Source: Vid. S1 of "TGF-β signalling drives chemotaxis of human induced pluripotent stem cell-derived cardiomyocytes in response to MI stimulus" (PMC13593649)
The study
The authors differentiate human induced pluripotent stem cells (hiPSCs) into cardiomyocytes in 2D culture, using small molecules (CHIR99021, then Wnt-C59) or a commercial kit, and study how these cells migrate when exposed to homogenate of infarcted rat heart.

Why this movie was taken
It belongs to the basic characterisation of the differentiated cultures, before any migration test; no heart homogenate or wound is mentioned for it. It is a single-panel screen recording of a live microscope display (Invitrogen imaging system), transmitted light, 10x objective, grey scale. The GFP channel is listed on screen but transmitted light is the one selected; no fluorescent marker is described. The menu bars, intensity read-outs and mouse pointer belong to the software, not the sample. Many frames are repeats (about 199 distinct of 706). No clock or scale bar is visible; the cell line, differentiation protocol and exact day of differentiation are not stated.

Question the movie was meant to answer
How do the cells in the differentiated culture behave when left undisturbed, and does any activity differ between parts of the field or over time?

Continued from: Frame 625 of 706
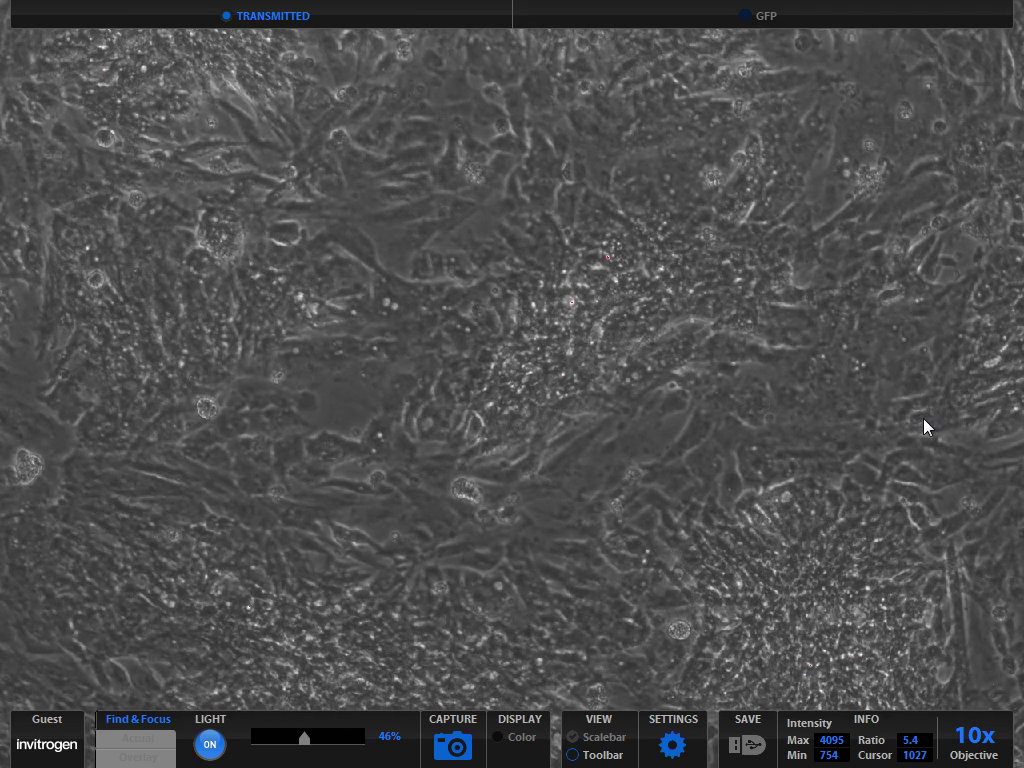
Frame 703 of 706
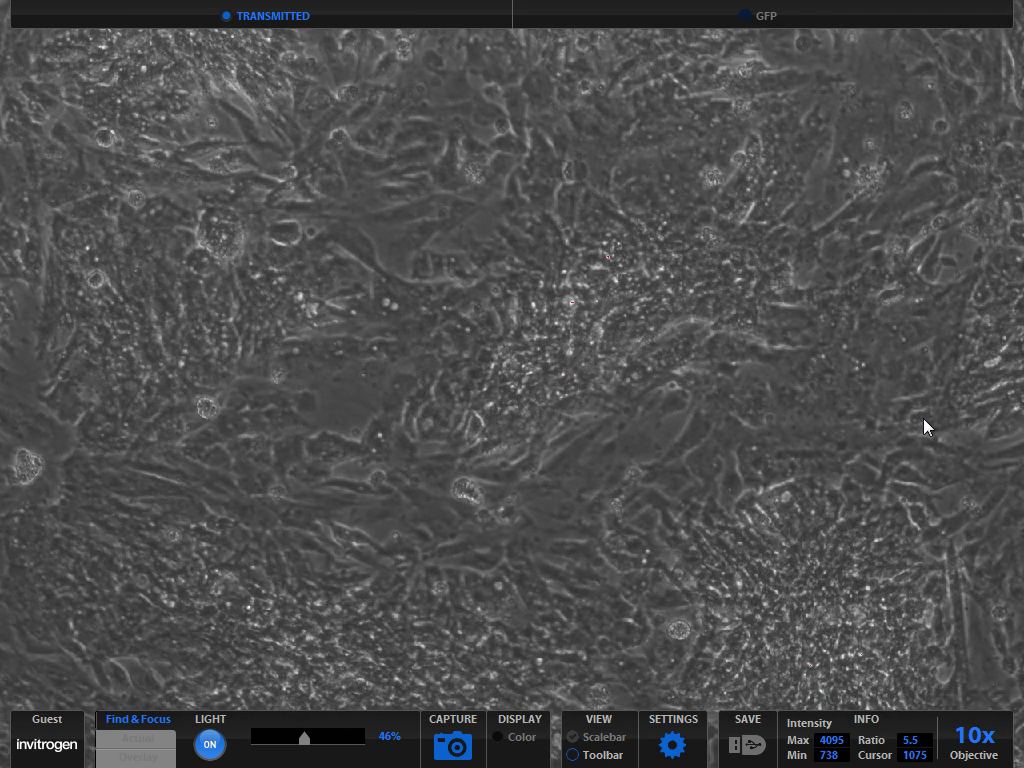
The culture is still beating as the recording ends, with undiminished strength. Three more contractions occur, and in each the central, left, upper-left, lower-left, lower-right and right-edge islands shorten and recoil as fully as in the first beat; here, just after the last one, all of them are at rest, which is why the final frames look quiet. The centre and right edge again lead.

The granule low in the lower-right island saturates mostly while the island is contracted, but here it drops out and returns within a few frames at rest. It sits near the detection limit and is a poor marker of phase compared with the movement itself.

The lanes keep their place and are mainly stretched by the islands. Loose round cells have crept a little further. Overall, the undisturbed culture shows sustained, spontaneous contraction shared by several cardiomyocyte-rich islands, with a repeatable small lag and no visible fatigue, detachment or sheet migration. Coupling through the intervening cells is the likeliest reason, but electrical and mechanical routes cannot be separated without voltage or calcium recordings.

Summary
The culture is probably a mosaic of cardiomyocyte-rich islands and flatter, fibroblast-like lanes, although no marker confirms this. In hiPSC-cardiomyocytes generally, depolarisation admits calcium and sarcomeres shorten; calcium removal then lets anchored, elastic neighbours pull the sheet back. The movie shows only the mechanical output, and it is clear: the central, left, upper-left, lower-left, lower-right and right-edge islands all contract in every recorded beat, each toward its own interior, with local area loss of roughly 5–9%, while the lanes are stretched slightly. The first beat begins at frame 7, is complete by frame 11–13, and has fully relaxed by frame 25. At least 26 beats are visible. They are about 22–24 frames apart in most well-sampled stretches and up to 28 late in the movie; between about frames 90 and 300 the display updated too rarely to follow every beat. The islands stay shortened for about 12 frames per beat, and the excursion does not decline. Separately, several loose round cells creep slowly over the sheet; the sheet itself does not migrate.

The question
The movie answers it. Left undisturbed, the differentiated culture beats spontaneously and continuously, with no sign of fatigue or detachment. Activity differs in space in two ways. The dense islands shorten, the flat lanes hardly do. And the centre and right edge start each beat one to two frames before the lower-right island, with the centre also relaxing first. The central island is not quieter than the lower-right one; its lower-left flank makes one of the largest excursions in the field. Over time the amplitude is steady. The interval lengthens slightly in the second half, but uneven capture could produce that, and without a clock no beat rate can be given.

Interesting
First, islands separated by lanes share every beat in a fixed order. One impulse spreading from or near the centre-to-right band, through lane cells or thin cardiomyocyte bridges, would explain this; other work shows that fibroblasts can link cardiomyocytes electrically, with slower propagation as more of them are interposed (PMC3123623), and that beating clusters brought into contact synchronise (PMC8178324). Mechanical pulling, or faster shortening under less load, could also set the order. Confidence is high for the shared beat, moderate for the order, low for the route; voltage or calcium imaging, gap-junction block or a cut across a lane would test it.

Second, the creeping cells go in different directions, some to one side, the lower-right border clump to the other. One beside the upper-left patch moves about its own width, flattening and rounding up again as it goes. That shape change suggests active crawling in this cell, and the mixed directions argue against a single flow of medium; ratcheting by the beats remains possible. The creep is certain, its cause is not; stopping contraction with a myosin inhibitor that spares crawling as far as possible, and a viability stain, would help.

Third, the lower-right island keeps a radial architecture even at rest. Repeated tension might align cells around its centre, or the pattern might date from colony growth. Confidence is low; troponin and actin staining and earlier time-lapse would distinguish these.

